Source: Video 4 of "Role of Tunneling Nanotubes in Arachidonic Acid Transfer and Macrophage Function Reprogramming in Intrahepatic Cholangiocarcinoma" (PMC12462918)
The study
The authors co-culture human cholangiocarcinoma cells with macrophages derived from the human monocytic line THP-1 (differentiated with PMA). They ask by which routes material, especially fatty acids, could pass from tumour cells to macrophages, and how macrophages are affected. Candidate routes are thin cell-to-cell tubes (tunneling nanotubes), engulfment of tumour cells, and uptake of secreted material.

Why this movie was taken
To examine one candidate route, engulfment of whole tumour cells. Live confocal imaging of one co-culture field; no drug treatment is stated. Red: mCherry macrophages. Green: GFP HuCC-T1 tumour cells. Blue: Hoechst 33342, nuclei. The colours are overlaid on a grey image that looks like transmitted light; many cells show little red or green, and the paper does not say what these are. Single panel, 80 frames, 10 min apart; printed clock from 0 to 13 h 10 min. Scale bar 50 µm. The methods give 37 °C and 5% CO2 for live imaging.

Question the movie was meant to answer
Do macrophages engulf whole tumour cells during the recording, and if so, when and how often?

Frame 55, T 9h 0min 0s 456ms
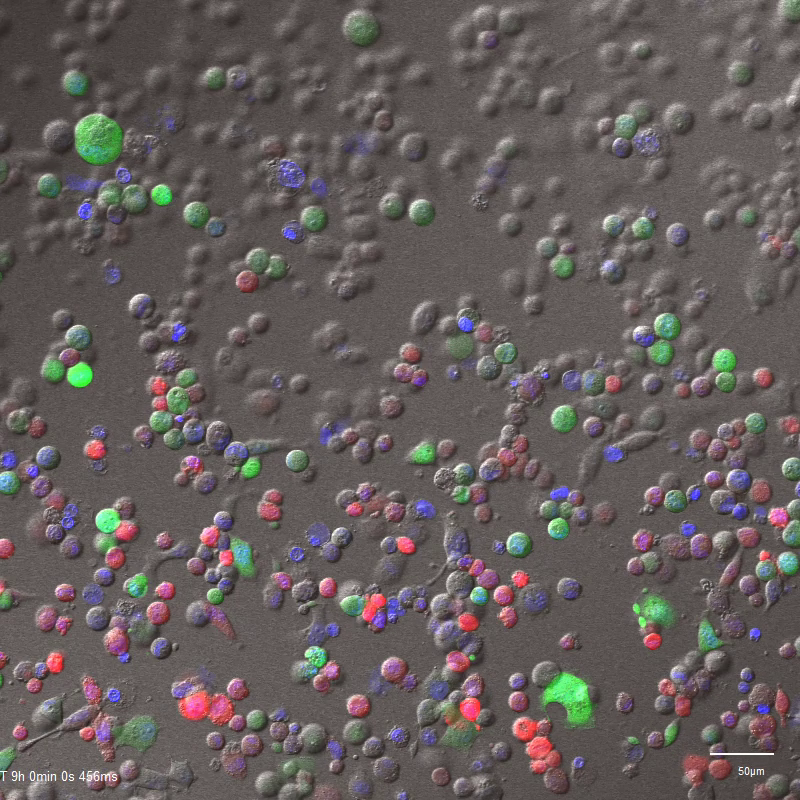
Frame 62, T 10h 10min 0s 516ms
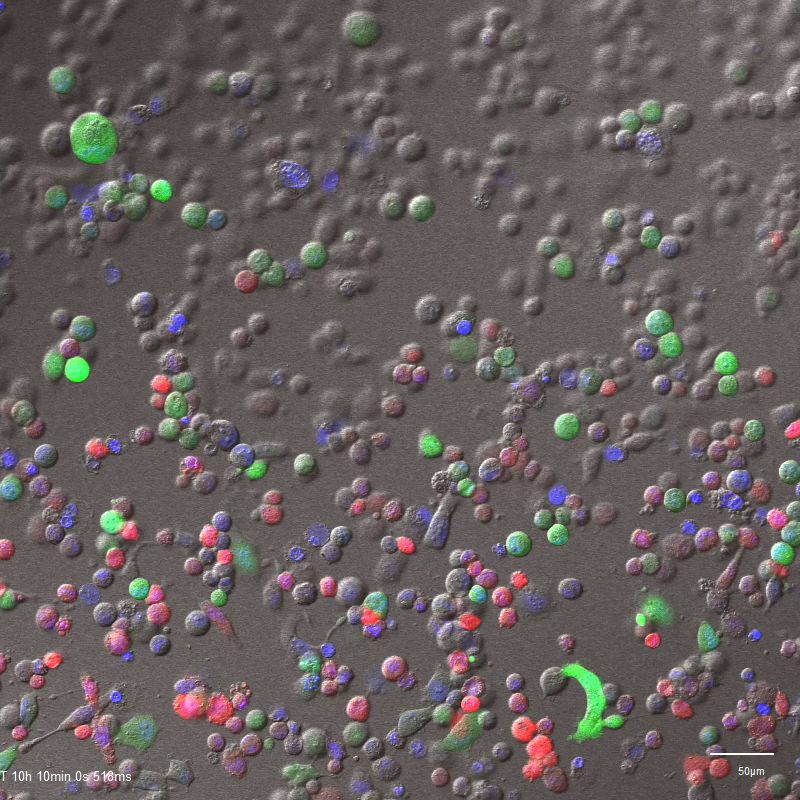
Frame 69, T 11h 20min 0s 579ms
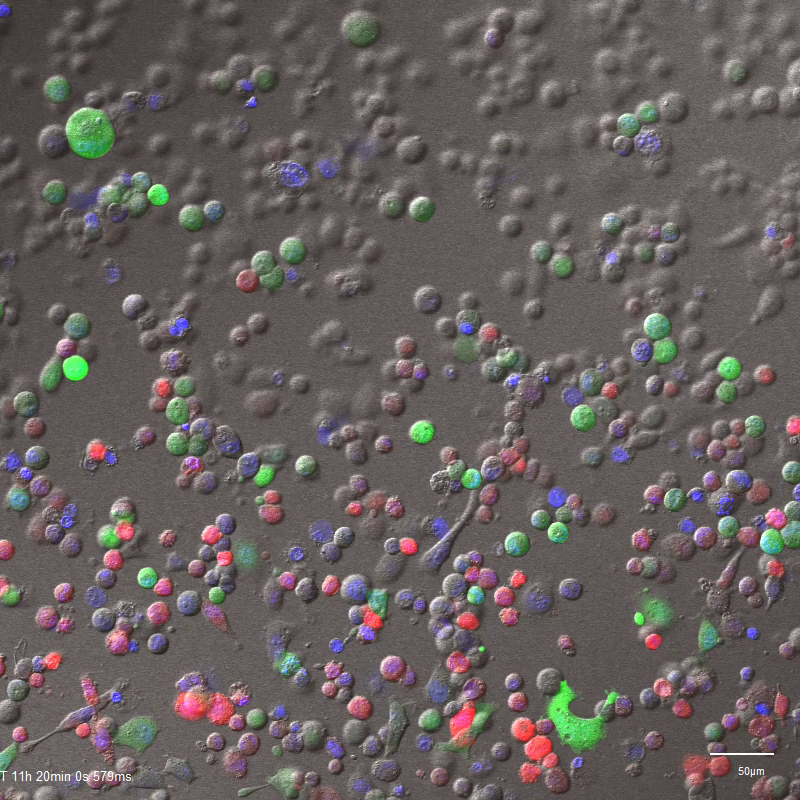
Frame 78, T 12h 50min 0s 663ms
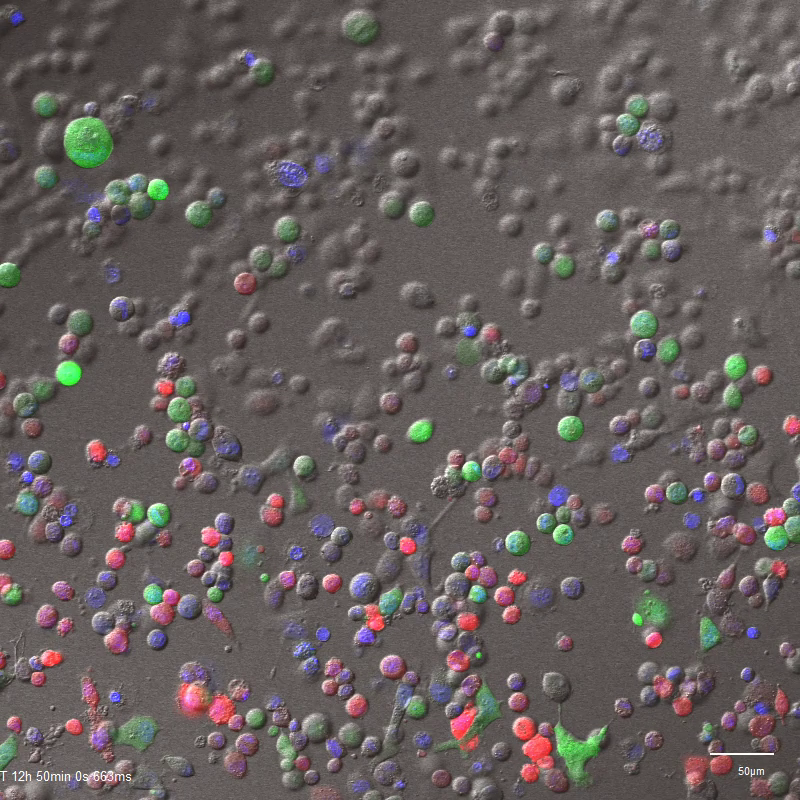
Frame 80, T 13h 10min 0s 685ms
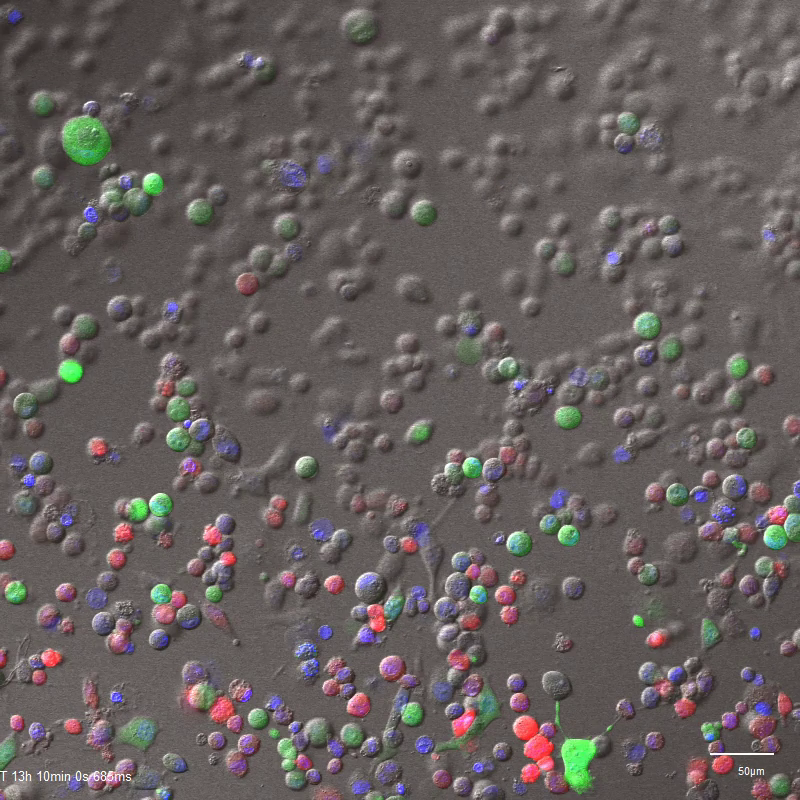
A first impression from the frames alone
Unresolved GFP body at a large macrophage, seen only at another focal height. By the notes, the same round GFP body appears in the same place when focus shifts (9 h 30 min, 10 h 40 min, faintly 11 h 40 min, 13 h 10 min), with mCherry along part of its edge. It remains the best whole-cell candidate. A tumour cell above or below the macrophage is simplest, but an intact cell inside a spacious vacuole would also reappear like this. The ordinary focal plane therefore hides at least one close association, which weakens any count of zero events.

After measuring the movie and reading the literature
Tumour cell touching macrophage, not shown swallowed
One green tumour cell that shows clearly only when the microscope refocuses overlaps a red macrophage whose visible edge stays open on one side, so it is most likely in close contact at another height, but one-plane images cannot fully exclude that it was swallowed.

The decisive test, a z-stack or a frame showing the cells part, does not exist for this pair. What follows concerns one body on one macrophage.

The body is real. Seven frames are abrupt refocus events, and a search for green present only at the late ones ranks this site first. Green covers 216-339 pixels at 4 of 4 late events (58, 65, 71, 80), with a crescent at 51, while the macrophage's red falls by about half or more. At 34 and 43 no green shows, and a little appears in some ordinary frames. Nearby red cells do not turn green, so it is not colour bleed.

The best reading is a rounded tumour cell in contact with a spread macrophage at a different height. Transmitted light shows a round body there with or without colour, followed from frame 7 to 80 with least certainty at 42-47. At 6 of 6 green-bearing frames tested, red borders only 41-53% of the outline examined, and at frame 80 a near-complete green disc has red along one side. That meets the reader's refuting condition, an open rim, in the planes sampled. A second cluster is a precedent: red and green overlap, then the green cell is free.

Several results count against certainty. A synthetic closed ring was missed when dim and only partly found at 65, 71 and 80 even when bright, so a thin wall could escape. Red surrounds the outline at 34, 43 and several ordinary frames. The pair stays together, shifting only about 3 um from frame 48 on. Red cover over the body fell before it rose (0.84, 0.55, then about 1.0). The direction of the refocus is unproven: 3 of 7 events support a higher plane. I give simple contact about 58%, an open or stalled cup 22%, a closed vacuole 12%. Cause and mechanism are untested.

The reader's methodological point holds modestly: in this field the ordinary plane hid one close contact, so "no instances" at one height is a weak zero for that pair. The paper uses the movie to rule out engulfment as the primary route without giving depth or scoring; Figs 3, 5 and 6 do not show this experiment. This pair does not contradict the paper. None of the 3 other movies can test it. Infrequent whole-cell uptake despite contact, and scoring internalised material in z-stacks, are known from PMC6008046. Only this single case is new, and it is ordinary.

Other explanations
1. Open or stalled phagocytic cup (about 22%). For: red crescent on one side at f58, 65, 80; pair stays together. Against: the crescent does not advance from f58 to f80. Cannot be separated from simple contact.
2. Intact cell inside a closed, thin-walled vacuole (about 12%). For: red surrounds the outline in ordinary planes and at f34/43; persistence; small relative shift; thin rims undetectable. Against: open arc at 6 of 6 green-bearing frames tested; no shrinkage or break-up; precedent that separated.
3. Colour bleed or display artefact (about 3%). Against: adjacent red cells show no green at the same frames.
4. Macrophage itself carries green material (about 3%). Against: red and green separate in space on refocus.
5. Tumour cell covering or engulfing the macrophage (about 2%). Green does not enclose red.

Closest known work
Nearest, PMC6008046 (opened): CAR-P macrophages; whole-cell eating infrequent (2 Raji cells per 100 macrophages in 4-8 h), contacts frequently insufficient for it, and bites scored by inspecting full z-stacks. Same: contact without whole-cell uptake, and depth used to score internalised material. Differs: engineered mouse macrophages, B-cell targets, z-stacks. What is left as new: only this one focus-dependent HuCC-T1/THP-1 pair in this movie.
PMC8191298 (opened): commentary on 3D time-lapse of erythrocytes entering macrophages by cup or sinking; differs in target and 3D data.
PMC10148074 (opened): flow protocol for tumour-cell uptake; says flow alone cannot tell live-cell engulfment from uptake of remnants.
PMC4622648 and PMC5617392 (not opened, abstracts): antibody-driven whole-cell phagocytosis; differ, no antibody or completed uptake here.
Searches in checks gave no paper on this pairing.

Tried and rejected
Bleed-through: rejected. Repeated frames: rejected. Relative motion as proof of independence: withdrawn; the earlier 3-to-11 um figure rested on the poorly tracked f44-47 start, and from f48 the shift is about 3 um. Rim test as proof of openness: weakened by the synthetic ring. Focus direction: mixed, 3 of 7. Field-wide count of hidden bodies: only 2 blobs of 60 px or more over 3 frame pairs, so no count is given; total pixels 187-272 versus 12-15 in ordinary pairs support only a focus effect. A possible second hidden green cell with its own nucleus beside a spread red cell near x 110, y 730 at f58 and f65 was seen by eye only. Hoechst in the body was too weak to judge a nucleus.

